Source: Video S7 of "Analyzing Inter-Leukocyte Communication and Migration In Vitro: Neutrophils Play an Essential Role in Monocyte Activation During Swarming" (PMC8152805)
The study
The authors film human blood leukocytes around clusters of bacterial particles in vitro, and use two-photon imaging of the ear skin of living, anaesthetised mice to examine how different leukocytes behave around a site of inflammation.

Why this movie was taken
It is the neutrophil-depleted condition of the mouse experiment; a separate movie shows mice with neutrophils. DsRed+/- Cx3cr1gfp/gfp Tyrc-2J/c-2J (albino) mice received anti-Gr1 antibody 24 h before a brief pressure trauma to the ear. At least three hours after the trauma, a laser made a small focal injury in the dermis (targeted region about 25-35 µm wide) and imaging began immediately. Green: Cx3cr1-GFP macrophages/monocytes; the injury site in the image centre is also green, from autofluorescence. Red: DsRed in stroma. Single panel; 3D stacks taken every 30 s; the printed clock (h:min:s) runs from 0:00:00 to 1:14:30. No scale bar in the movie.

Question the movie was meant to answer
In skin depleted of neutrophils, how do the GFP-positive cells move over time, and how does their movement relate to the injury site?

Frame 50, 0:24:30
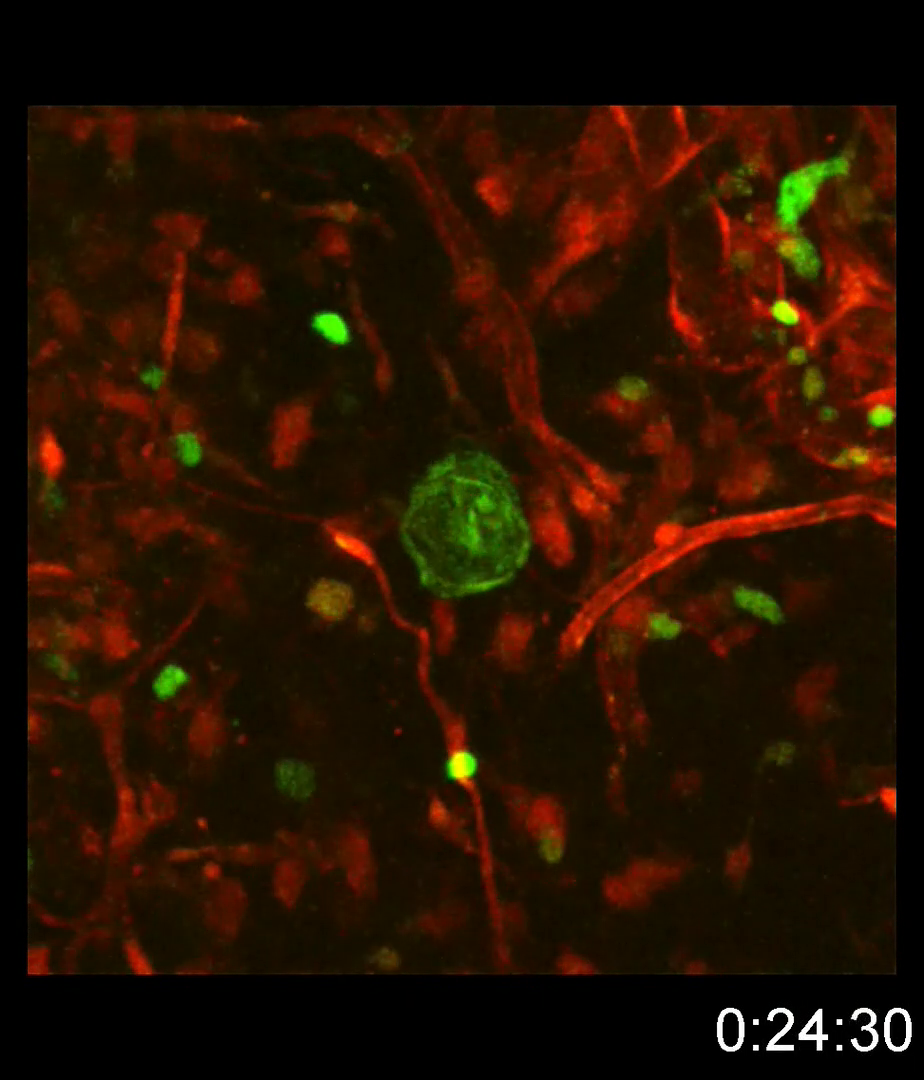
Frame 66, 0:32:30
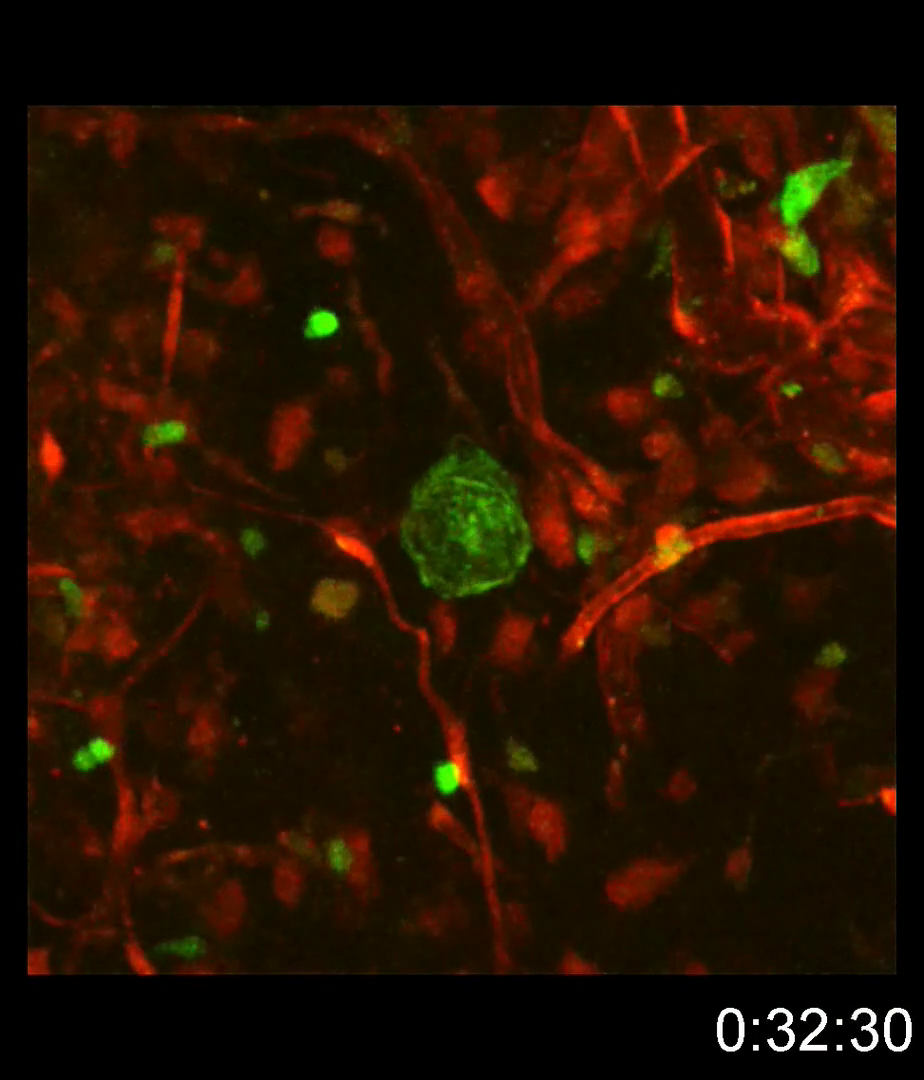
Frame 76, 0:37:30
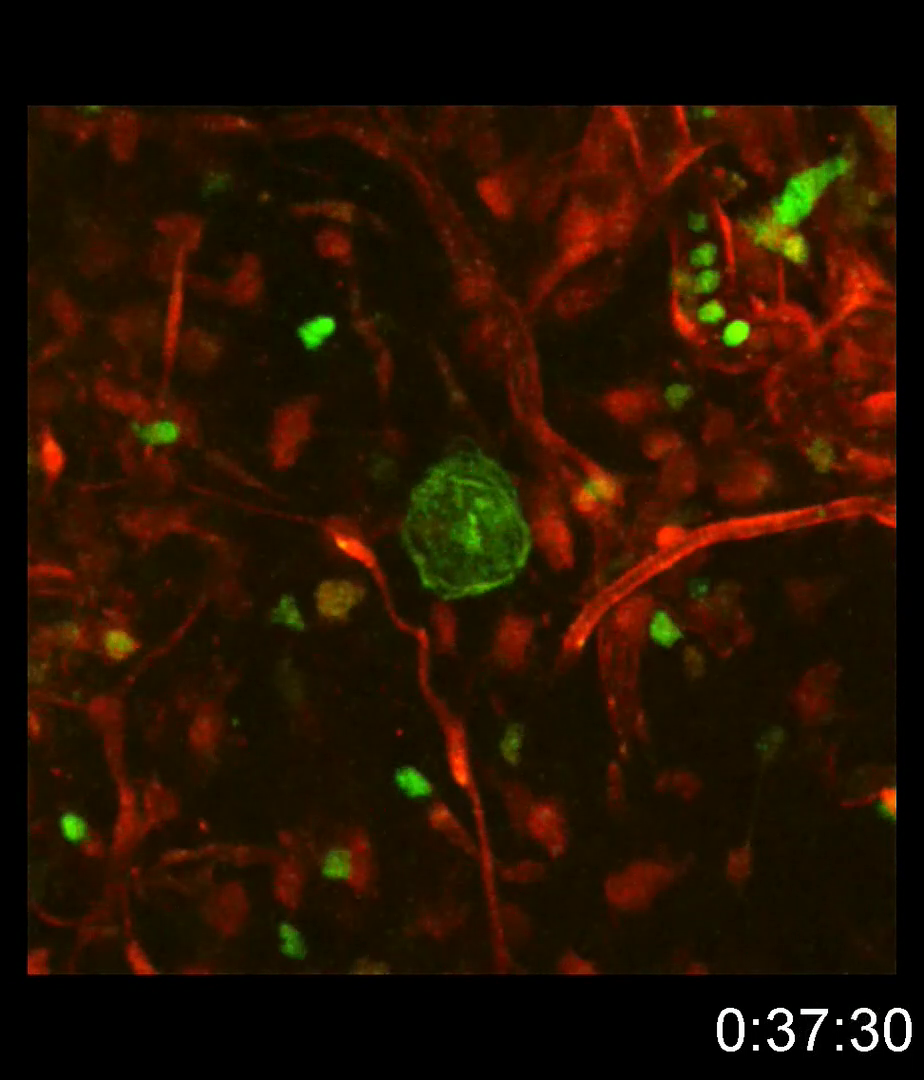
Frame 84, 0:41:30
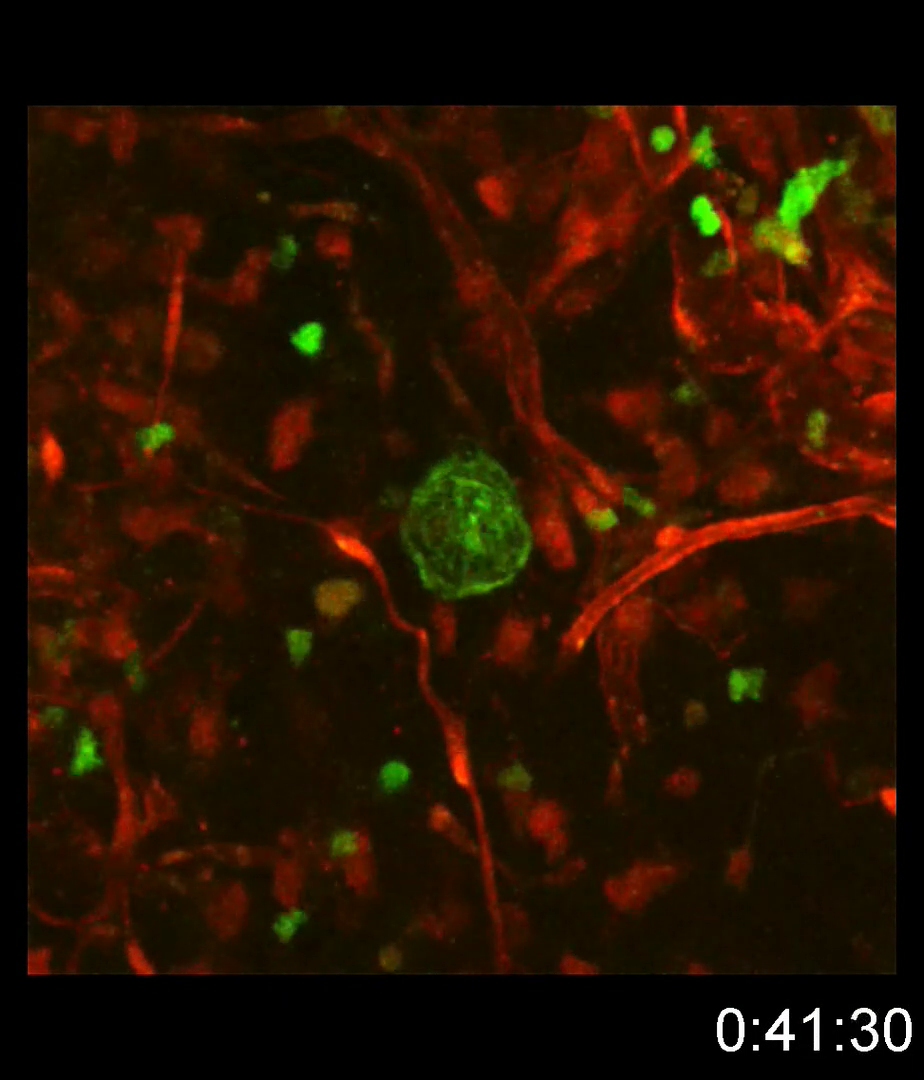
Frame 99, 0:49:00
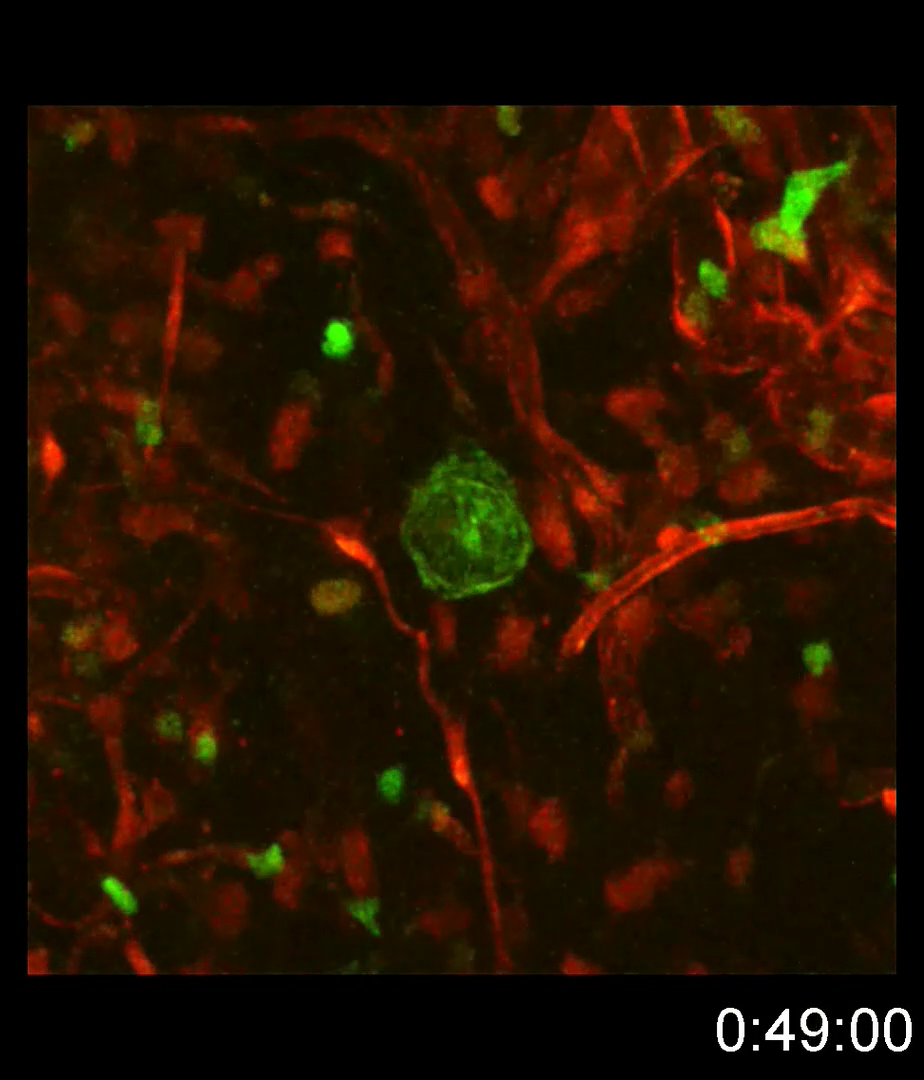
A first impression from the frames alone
Evenly spaced file may be one moving cell recorded several times in one stack. At 0:37:30 five similar GFP bodies line the curve with almost equal spacing, and brightness rises steadily from one end to the other. Independent blood cells should be irregularly spaced. One cell moving at steady speed while the focus steps through the stack would leave such a series in a projection. If so, the file measures slow rolling or fast crawling along a wall, not a train of monocytes, and the counts of passing cells are too high. The less regular groups at 0:12:30 and 0:24:30 may be several cells.

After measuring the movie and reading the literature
One rolling cell probably photographed several times
A neat row of five glowing cells in a mouse skin channel, probably a small blood vessel, is most likely one or two blood cells rolling along and photographed again in successive focal slices, though the slices needed to prove it are not public.

The decisive test, which slice holds each body, cannot be run on a projected movie, and one prediction failed: no series brightens and then fades. The conclusion is therefore limited to frame 76 and held at about 70%.

The observation is real. At 0:37:30 five round GFP bodies lie along a curved channel, about 7 um apart, each brighter than the last. Their places are empty 30 s before and after. The even spacing proves little, because cells that cannot overlap would look as regular one time in ten, and six of nine comparable series are uneven.

The best evidence is the brightness order. In a strict recount the path shows two or more one-frame bodies in 17 frames; the brightest is at the lower-right end in 13 of 17, where 6.45 are expected. Of nine series with three or more bodies, six rise strictly and three do not (p=0.0002). A looser count agrees, also after correction for place in the channel. Separate cells have no evident reason to line up this way.

Optics offer a cause, which is untested. With 2 um steps a leukocyte should fall in about five to seven slices (model). Moving about its own width per slice, it would leave a row of copies. Crawling at 17-19 um/min would leave each cell nearby in the next frame, and none is there. If the row is one cell, its speed exceeds 1 um/s, and 2.5-7 um/s is likely under assumed slice times. That is below the 57 um/s of neutrophils in normal ear and points to slow rolling, by inference.

Several results count against a simple version. The fading half is missing in nine of nine series, so the scanned depth must end at the vessel or the vessel must slope. Two dim bodies close by in frame 77 need a pause or a second cell. Next-frame bodies lie further along in only five of ten pairs, so the direction of travel is not established. Close pairs in frames 26, 70 and 84, and frame 50, suggest two cells.

Video 6, the only other mouse movie, shows no such file, but may hold no such vessel. Fig. 4 and the whole supplement do not show or mention it. The paper counts no passing cells, and its conclusion about monocytes without neutrophils is untouched. This is probably a sampling artefact with a usable but uncalibrated speed in it. The raw stacks, or fast single-plane imaging, would decide.

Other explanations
1. Several separate cells travelling together in frame 76: about 20%. For: evenness not significant once overlap is forbidden (P=0.10); 6 of 9 series uneven; no falling limb. Against: brightness order (13 of 17; 6 of 9 strict), and each slow cell should itself be copied.
2. Mixed, two cells plus copies: about 30% for frame 76 (overlaps the best explanation), more likely for frames 26, 50, 70, 84. For: close bright pairs 11-17 px apart in 26, 70 and 84; two bright bodies with dimmer ones between in frame 50; frame-77 bodies.
3. Brightness set by vessel depth at each place: about 10% as the sole cause of the gradient; it could coexist with 1. Against: position-corrected tau 0.60, though that correction uses only 100 bodies.
4. Free flow at hundreds of um/s: under 5%. Bodies are round to mildly oval (axis ratio 1.05-1.36); a slow raster should shear them. Line time is not given, so this is inference.
5. Patrolling crawl at 17-19 um/min: under 3%. It would leave each cell about 9 um away in the next frame; the five places are empty.
6. Tissue jerk or splice: under 1%. Stroma and fixed cells are not multiplied; no jump in frame differences.

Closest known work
Nearest opened: PMC5742122, review of patrolling monocytes: 17-19 um/min in dermal venules, separates rolling from patrolling by speed, states that a clear definition of monocyte rolling before patrolling is not yet available. Same cell type and tissue; no use of stack copies. Left as new: only the reading of this particular file, as an artefact that carries a speed.
PMC7700516 (opened): neutrophil rolling about 57 um/s in normal mouse ear. Same organ, other cell, fast imaging.
PMC6071013 (opened): low frame rate gives discontinuous movies of moving cells; not stack copies.
PMC5332504 (opened): CX3CR1-GFP intraluminal crawling in spinal cord vessels.
PMC6610068 (opening only): scan speed distorts measured red-cell size and velocity; same principle in the scan plane.
PMC3879961, tried as the earlier swarming paper: not in the open collection, so its text and stack depth are unchecked.
None of the searches found this exact case; duplication of moving objects in a sequential z-stack projection is general microscopy knowledge.

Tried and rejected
Spacing as proof: rejected (P=0.10), and 6 of 9 series are uneven. Through-focus rise and fall: looked for, 0 of 9. Direction from the next frame: 5 of 10, no better than even. Constant speed across frames 76-77: does not fit. Position as sole cause of the gradient: not supported. The reader's claim that the less regular groups at 0:12:30 and 0:24:30 are several cells: frame 26 is uneven yet strictly monotonic (6 of 6), frame 50 is not monotonic; unsettled. The reader's claim that counts are too high: no such count in the text or figure read. The first loose finder included crawlers and noise, so it was replaced by the strict recount. Repeat in Video 6: none.

